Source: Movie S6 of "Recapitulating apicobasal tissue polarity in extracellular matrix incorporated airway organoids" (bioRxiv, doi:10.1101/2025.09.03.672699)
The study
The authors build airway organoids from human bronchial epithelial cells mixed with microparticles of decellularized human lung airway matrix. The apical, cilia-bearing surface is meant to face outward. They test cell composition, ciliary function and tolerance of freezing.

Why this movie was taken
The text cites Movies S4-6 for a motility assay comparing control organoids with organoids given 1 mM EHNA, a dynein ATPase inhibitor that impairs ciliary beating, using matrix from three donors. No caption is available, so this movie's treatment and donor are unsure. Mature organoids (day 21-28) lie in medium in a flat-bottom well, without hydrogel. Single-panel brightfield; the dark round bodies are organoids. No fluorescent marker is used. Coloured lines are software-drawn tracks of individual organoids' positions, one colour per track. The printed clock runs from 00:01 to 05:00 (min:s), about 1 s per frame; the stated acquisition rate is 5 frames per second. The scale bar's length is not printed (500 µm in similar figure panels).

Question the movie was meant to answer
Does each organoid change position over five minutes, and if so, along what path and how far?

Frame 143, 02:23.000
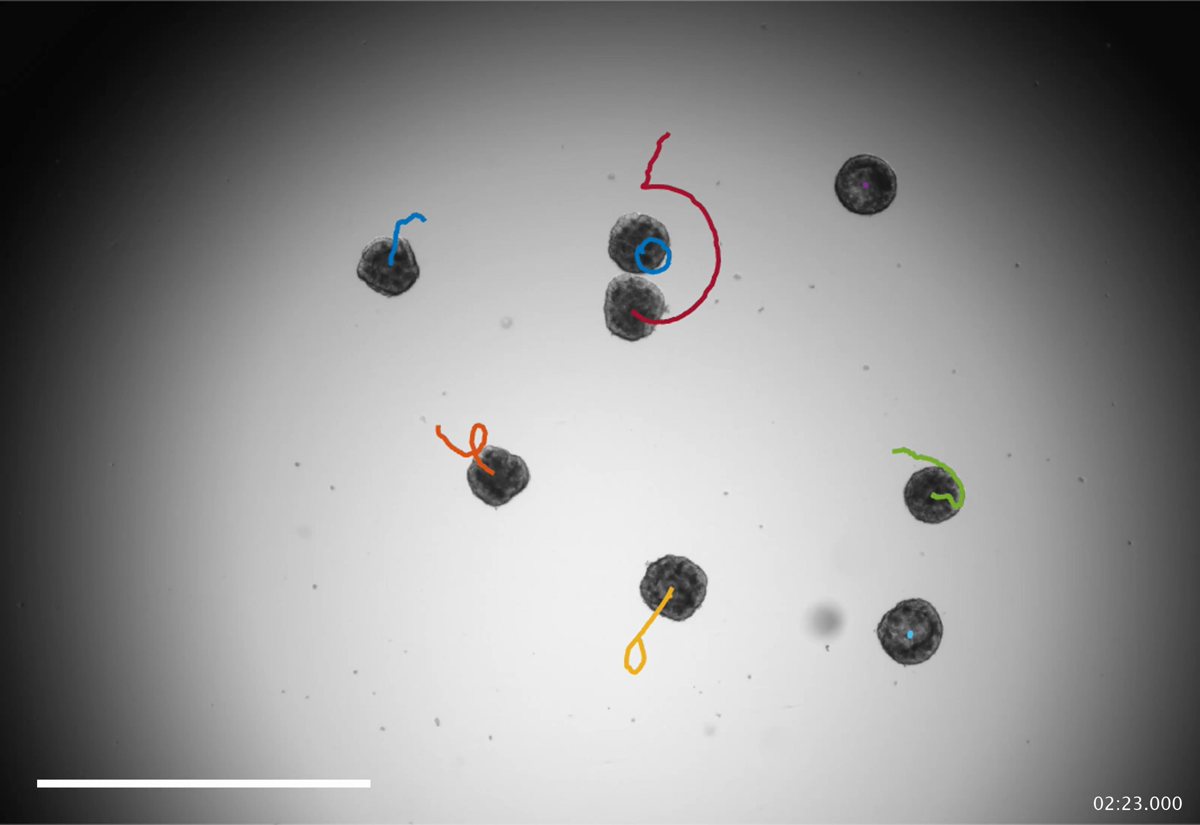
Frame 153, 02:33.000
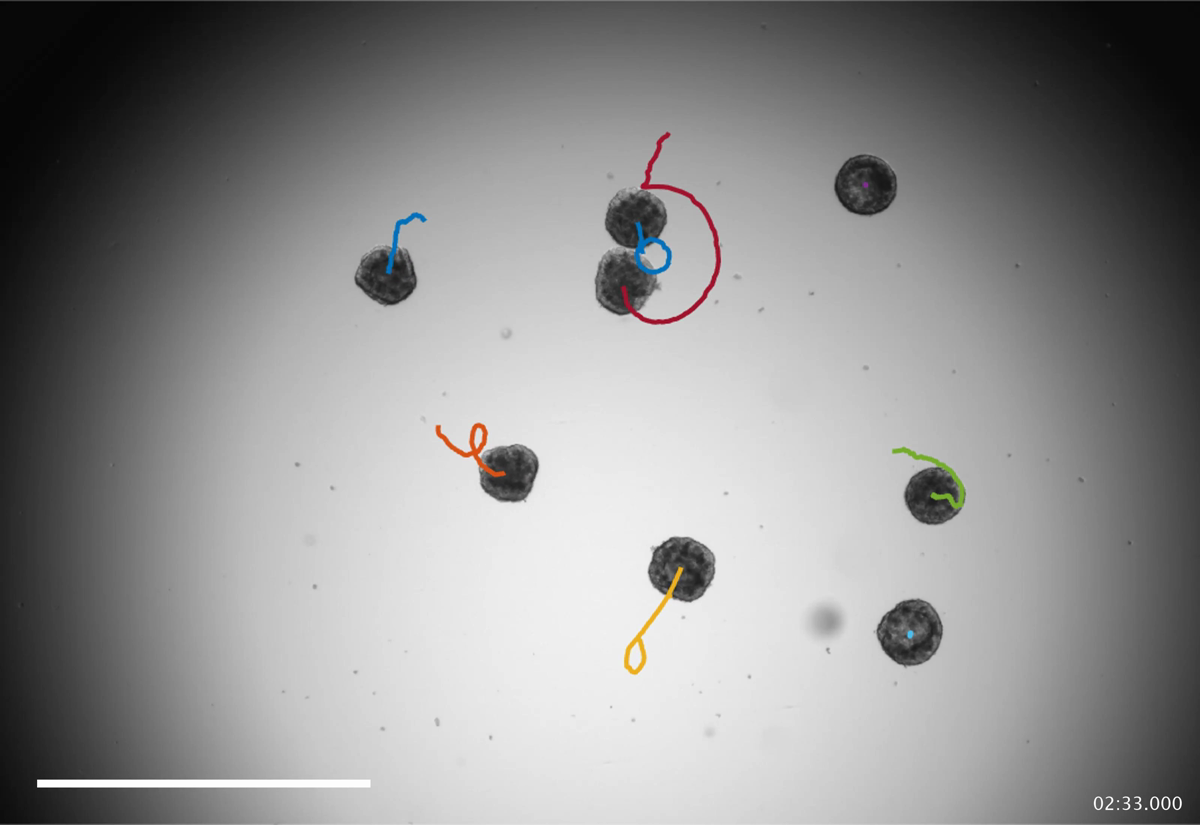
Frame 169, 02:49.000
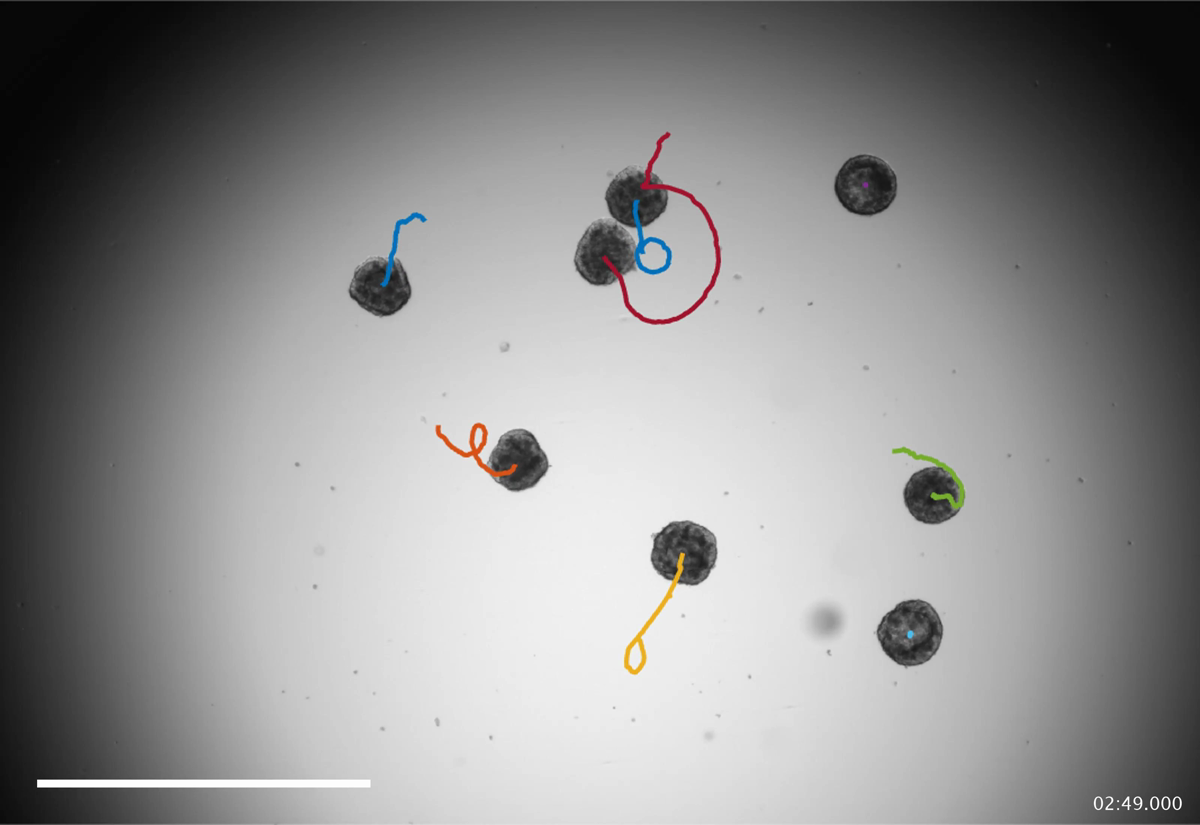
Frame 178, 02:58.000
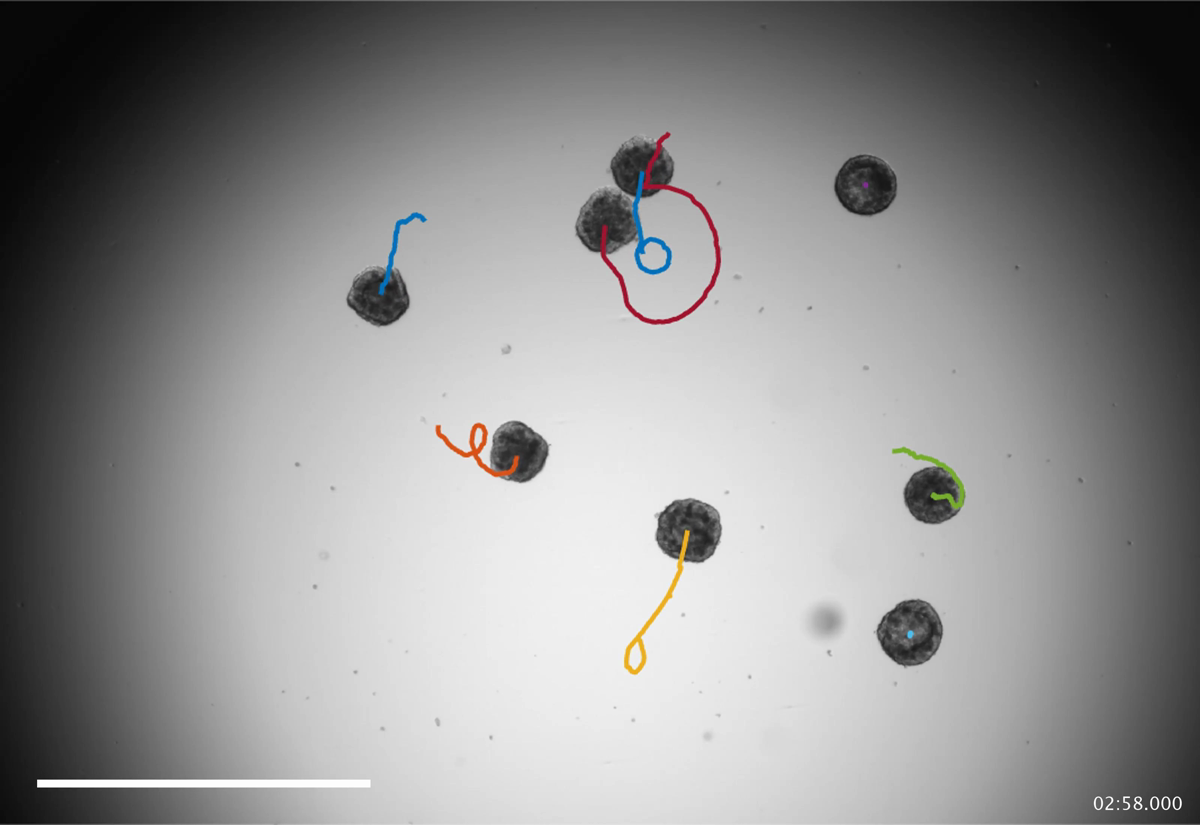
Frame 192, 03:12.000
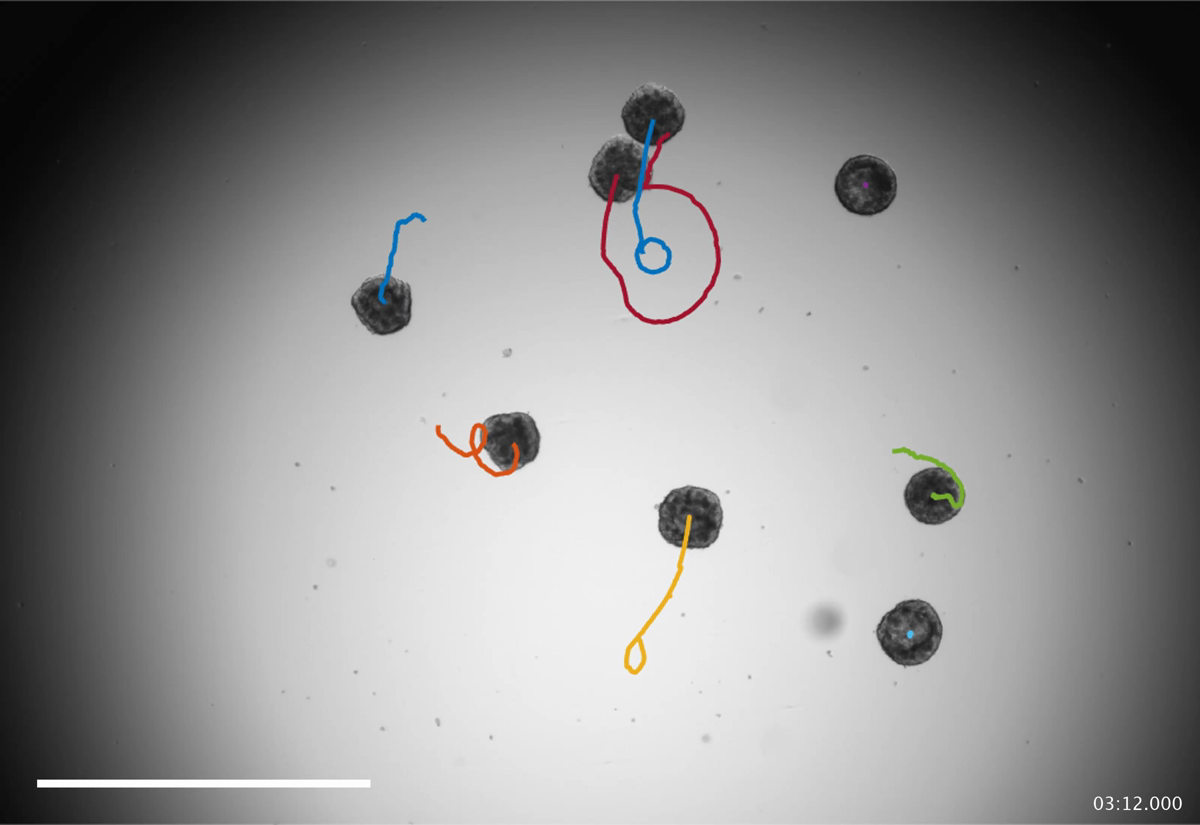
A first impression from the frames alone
The doublet swims faster than either organoid did alone. Seen: before contact the ragged organoid moved at about 2–3 µm/s and its neighbour at about 2 µm/s or less. As a non-rotating pair they held about 5–6 µm/s for tens of seconds (bar assumed 500 µm). The neighbour leads, with the ragged one trailing obliquely. Inference: coupling may suppress spinning, turning thrust formerly spent on torque into travel, or may tilt the ciliated faces into a better orientation to the floor. Assembly would then set motility as much as ciliary function does. Alternatives are lower floor drag, release of a tether or background flow.

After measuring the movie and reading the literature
Touching organoids sped up only after pivoting stopped
In one movie, two touching human airway organoids turned slowly together for about 90 seconds, then stopped turning and glided away two to three times faster than either had moved alone; neither of the two other pairs that could be measured outran its faster member clearly, so pairing is not shown to be the cause.

The speed jump is real in this one pair. Before touching, the ragged organoid moved at about 2-3 µm/s and its neighbour at about 1-2 µm/s; later the pair held 4.7-5.8 µm/s for about 45 s (bar taken as 500 µm). Stationary organoids stayed near zero. The true bar length is unresolved, probably nearer 1000 µm, but the ratios do not depend on it.

What caused the jump is untested. That would need tracer beads, beat frequency, a view of the floor contact and repeated pairings, none of which these files contain.

Contact did not bring speed. It came near frame 31, and from frame 53 to 143 the two turned together at about 2 deg/s while their centre moved at only 1.2-2.4 µm/s. The neighbour circled a nearly fixed point with 0.2 px scatter. The pair then moved straight, slowed and turned again, and finally glided without turning. Its direction of travel stayed about 20 degrees off the pair axis. One steady thrust on a body that is first held and then free would look like this. The holding is inferred. Against it, no attachment is visible, the ragged organoid's circle shrank and shifted, and a rough estimate of the turning rate is more than twofold too low. A lone organoid in the well stopped and restarted as abruptly, another lone one outran the pair, and the ragged organoid reached 6-8 µm/s while slipping round its neighbour.

The reader's inference is partly supported: opposite spins before contact and no spin in the fast phase fit torque cancellation. But the speed gain is in 1 of 3 measured pairs. In S7 the pair moved at 6.6-8.0 px/s, within the range of its faster member (6.6-8.2), although above its slower one when apart, with a brief start near 8.5. In S8 a straight swimmer slowed from 3.2-3.9 to mostly 0.6-1.2 px/s on meeting an immobile organoid and began to orbit. S10 was not measurable. Floor specks stayed still and the few drifting particles moved against the pair, a weak test against bulk flow.

Figs 5 and 6 and the supplied PDF were examined. Fig 6I prints pair paths, but no passage found discusses contact. S5 is the Fig 5C EHNA panel, so S6 is probably EHNA-treated too. The nearest opened paper, on airway Anthrobots, already reports circling, straight motion and aggregation; choanoflagellate colonies supply the vector-sum principle. What is left is one before-and-after record of one pair. Whole-movie averages may mix solo and paired movement.

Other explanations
1. Pairing suppresses spin and turns thrust into travel (about 20% as main cause). For: opposite spins before contact; high speed when turning stops. Against: 90 s of slow turning in contact; no clear gain in S7; S8 slower. Could still explain the straight path after release.
2. Ciliated faces re-seated or tilted (about 17%). For: spin match is poorer in places in the fast phase (correlation 0.63-0.99), which allows rolling. Against: stable travel direction in the pair frame.
3. Bulk flow (about 5%). Against: floor specks and stationary organoids stay put, and a few drifting particles go down the image at about 0.6-1.1 px/s while the pair goes up at about 3.5 px/s. Weak test: few tracers, none shown beside the pair, some out of focus.
4. Drug effect changing with time (about 5%). Against: other organoids did not speed up together. The treatment itself is inferred.
5. Tracking or timing artefact (about 1%).
Remaining few per cent: other causes.

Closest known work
Nearest opened: PMC10811512 (passages), motile human airway Anthrobots: circling, linear and mixed paths with switching, collisions suggested as a cause; superbots formed by aggregation. Same: cilia-driven human airway bodies, circling or straight. Differs: no speed of a pair against its members in the passages read.
PMC7616083 (passages), choanoflagellate colonies: velocity is a vector sum, off-centre thrust gives rotation, slow rise of speed with size. Same principle; differs in being flagellated cell colonies, with no before/after pairing.
PMC12376695 (passages), Anthrobot life cycle: merging in growth, displacers and statics; no pair speed in those passages.
PMC5711812 (abstract only): self-propelled bead chains that rotate. PMC13507971 (abstract only): protocol for these organoids.
Left as new: one before-and-after speed record of one airway organoid pair.

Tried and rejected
First segmentation merged the pair and failed near the dark edge; one run gave no output; replaced in a check. Edge speck tracks at y=4 are artefacts. The generic tracker lost or swapped organoids in S7 and S10: in S7 the label "blue" at 9.6-9.8 px/s (frames 141-160) was on the orange member by position, on the outside of the turning pair; the pair was re-seeded and used for frames 160-189 only. S10 speeds not used. Stage drift and duplicate frames rejected. Lower-left organoid's first value (10.5 µm/s) dropped because its seed was misplaced.

